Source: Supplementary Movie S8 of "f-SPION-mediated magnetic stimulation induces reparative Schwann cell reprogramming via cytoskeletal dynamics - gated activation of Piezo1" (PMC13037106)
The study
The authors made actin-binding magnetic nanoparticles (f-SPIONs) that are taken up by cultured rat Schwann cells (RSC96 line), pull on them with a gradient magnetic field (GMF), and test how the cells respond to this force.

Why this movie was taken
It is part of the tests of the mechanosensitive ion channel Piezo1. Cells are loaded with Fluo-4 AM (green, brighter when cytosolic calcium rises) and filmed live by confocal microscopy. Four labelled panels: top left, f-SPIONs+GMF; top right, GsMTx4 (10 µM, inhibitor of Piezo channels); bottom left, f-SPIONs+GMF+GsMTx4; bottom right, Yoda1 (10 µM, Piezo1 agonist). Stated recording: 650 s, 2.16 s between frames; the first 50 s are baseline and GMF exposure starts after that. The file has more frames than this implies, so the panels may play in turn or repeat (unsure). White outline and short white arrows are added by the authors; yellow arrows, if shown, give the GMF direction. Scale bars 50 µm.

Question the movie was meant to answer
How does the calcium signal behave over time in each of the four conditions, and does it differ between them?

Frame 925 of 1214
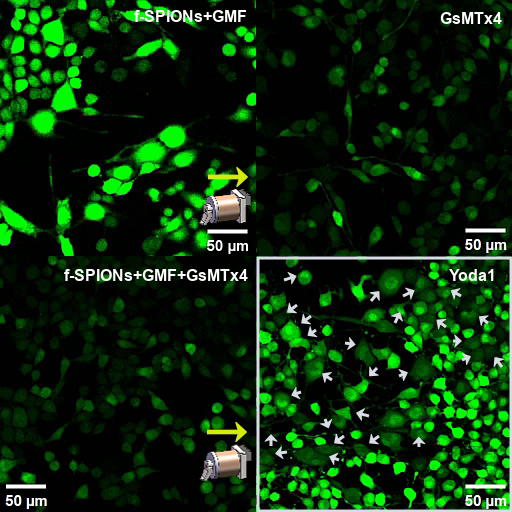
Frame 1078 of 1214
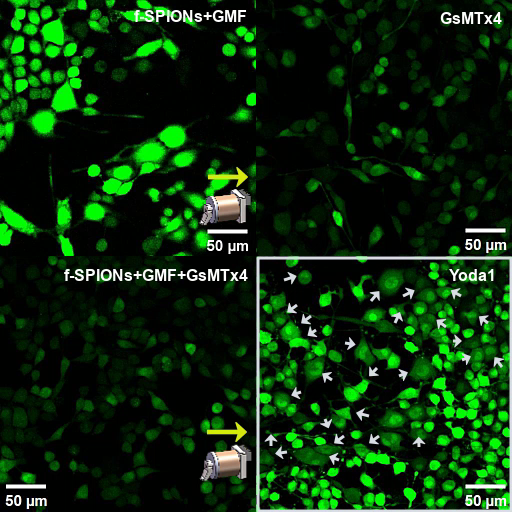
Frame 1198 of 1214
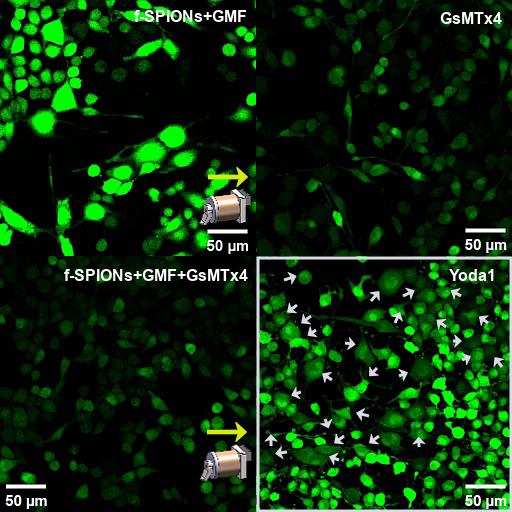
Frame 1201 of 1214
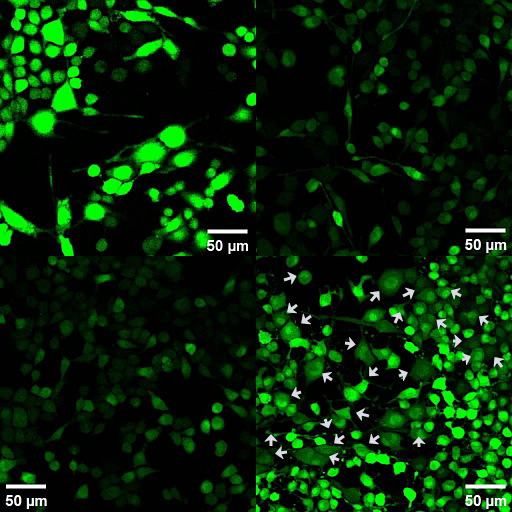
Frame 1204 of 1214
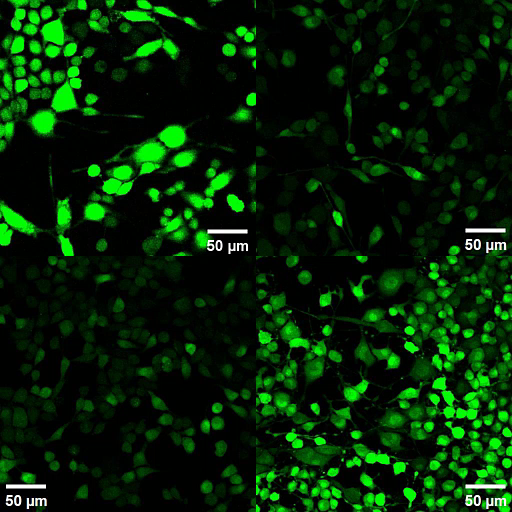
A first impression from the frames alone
Chemical Piezo1 opening gives repeated, out-of-step calcium peaks, while the pull gives one long rise. Seen: several unsaturated Yoda1 cells rise, fall and rise again over minutes, each on its own schedule, while measurable pulled cells make one slow climb followed by a plateau or decline. Known: calcium entry can trigger cycles of ER release and refilling. Inference: steady cytoskeletal load may hold a small entry that clamps calcium high, while agonist opening leaves room for cycling. The two stimuli might then carry different downstream information even if they use the same channel. Caveats: some Yoda1 cells were active before the likely addition time, and saturated cells could hide peaks in either culture.

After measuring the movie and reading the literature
Repeated calcium peaks in one Yoda1 dish
In the one Yoda1-treated Schwann cell field shown, 22 of 73 measurable cells had two or more calcium peaks, against 2 of 144 magnetically pulled cells in three movies, but the Yoda1 cells were equally active before the 50-second mark and there is no vehicle control, so the drug is not shown to be the cause.

Repeated calcium peaks in the Yoda1 field are real, but their cause is untested. There is one Yoda1 field, no vehicle control, and about half the regions in the S8 Yoda1 and pulled panels are clipped.

I segmented the twelve panels of Movies S6, S7 and S8 and counted peaks after the first minute. Two or more peaks occurred in 22 of 73 unclipped Yoda1 cell bodies, against 2 of 144 pulled bodies and 2 of 512 in the other eight panels. Never-clipped cells agree (17/49 against 2/117), as does an absolute threshold. The field does not move after frame 925, and image strips show cell bodies brightening in place, with a few thin processes removed from the main count. Most Yoda1 bodies, 51 of 73, did not repeat, and a looser threshold narrows the gap (37/76 against 11/156 pulled and 52/844 others).

Two parts of the reader's contrast are narrower than stated. A rise with at most one peak describes pulled cells in S8 (27/33) and S7 (42/45), but not S6 (27/66). Low synchrony is not special to Yoda1: median correlation is 0.07 there, but 0.12 in S6 pulled cells and 0.02 in pulled cells with Cyto D.

Nothing marks a drug response within the recording. The median Yoda1 signal stays within 4% for about five minutes and then falls. In 26-second windows, 13 of 73 bodies changed by over 15% before the 50-second mark and 6-13 of 73 after it. An earlier figure of 25/73 touched the frame jump and is withdrawn. Yoda1 may have been present from the start, or the dish was active anyway; the Methods passages I read give no addition time. Local crowding inside the field does not predict repeats, on small numbers.

The paper plots the pattern: Fig. 8p2 fluctuates, including in baseline, while m2 climbs once. Fig. 8b2 shows some pulled cells with multiple transients. The text calls the responses comparable, though Fig. 8q,r mark them different. Fig. 9 finds no difference in c-Jun or STAT3 between Yoda1 and pulling, but differences in NCAM and integrin beta1 mRNA, so a separate downstream message is not established.

Piezo1 activation is already tied to astrocyte calcium activity. Force and Yoda1 give similar kinetics in endothelium, and prolonged stretch starts oscillations in stem cells. What remains new is a count, and a caution that this positive control does not reproduce the pulled kinetics in this movie.

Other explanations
1) Culture state (crowding, rounding, dye load, stress), not Yoda1: 0.35. For: activity before the 50 s mark, brightest and densest field. Against: inside the field repeat peaks do not follow local density (8/26, 11/35, 3/12; small numbers) and dense Cyto D cells show 0/25.
2) Yoda1 acting off target (Kv1.3 block, IC50 9 uM, PMC13688990, abstract only): 0.15, untested.
3) Clipping hides peaks in pulled cells: 0.1 as the whole explanation. Never-clipped cells agree (17/49 vs 2/117), but excluded cells cannot be read.
4) Drift, fluid step, noise or neighbour bleed: 0.03. No movement after frame 925, equal noise 0.014-0.016, nearby-cell correlation 0.19.
5) Pulled cells also make repeated transients in some fields: supported in part by Fig. 8b2. It limits any rule about pulling, not the count in S8.
Rivals 1 and 2 are alternatives to Yoda1 acting on Piezo1.

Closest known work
Nearest source of the pattern: PMC13037106 (source, opened), which plots it in Fig. 8p2 and m2. Left as new: only the count (22/73 vs 2/144) and the mismatch with 'comparable'.
PMC11012114 (opened at passages): states that Piezo1 activation raises astrocyte calcium wave activity, citing Velasco-Estevez 2020, Glia, 'Piezo1 regulates calcium oscillations and cytokine release from astrocytes' (not opened). Same: Piezo1 and repeated glial calcium activity. Differs: astrocytes; no pull-versus-agonist comparison in the passages.
PMC8998223 (opened at passages): 10 uM Yoda1 gives two-component entry with a store-operated phase. Differs: mean traces, endometrial stem cells.
PMC7948745 (opened at passages): shear and Yoda1 both give transient or sustained calcium, the sustained part through TRPV4. Goes against a force-versus-agonist split.
PMC4203723 (opened at passages): prolonged stretch starts oscillations in mesenchymal stem cells. Goes against load preventing cycling as a general rule.
PMC9861983 (abstract only): Yoda1 calcium transients in satellite glia.
PMC12384225, PMC10178441, PMC10356793: opened by keyword, no relevant oscillation passage returned.

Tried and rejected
Rejected as sources of the peaks: drift, noise, arrow overlays, replayed frames, clipping as sole cause. Withdrawn after re-check: 25/73 cells active before the step (now 13/73); out-of-step behaviour as a mark of Yoda1 (S6 pulled 0.12 and pulled+Cyto D 0.02 are also low); 'pulled cells rise once' as a general statement (S6 fails). Not run because impossible here: vehicle, timed addition, calcium-free, thapsigargin, knockdown, unclipped data. Assumption: S6 has 500 file frames per panel, taken as 650 s. The S8 pulled panel shows its magnet icon from frame 10 (about 20 s), so its baseline is short. Ten searches found no pull-versus-Yoda1 kinetics in Schwann cells.

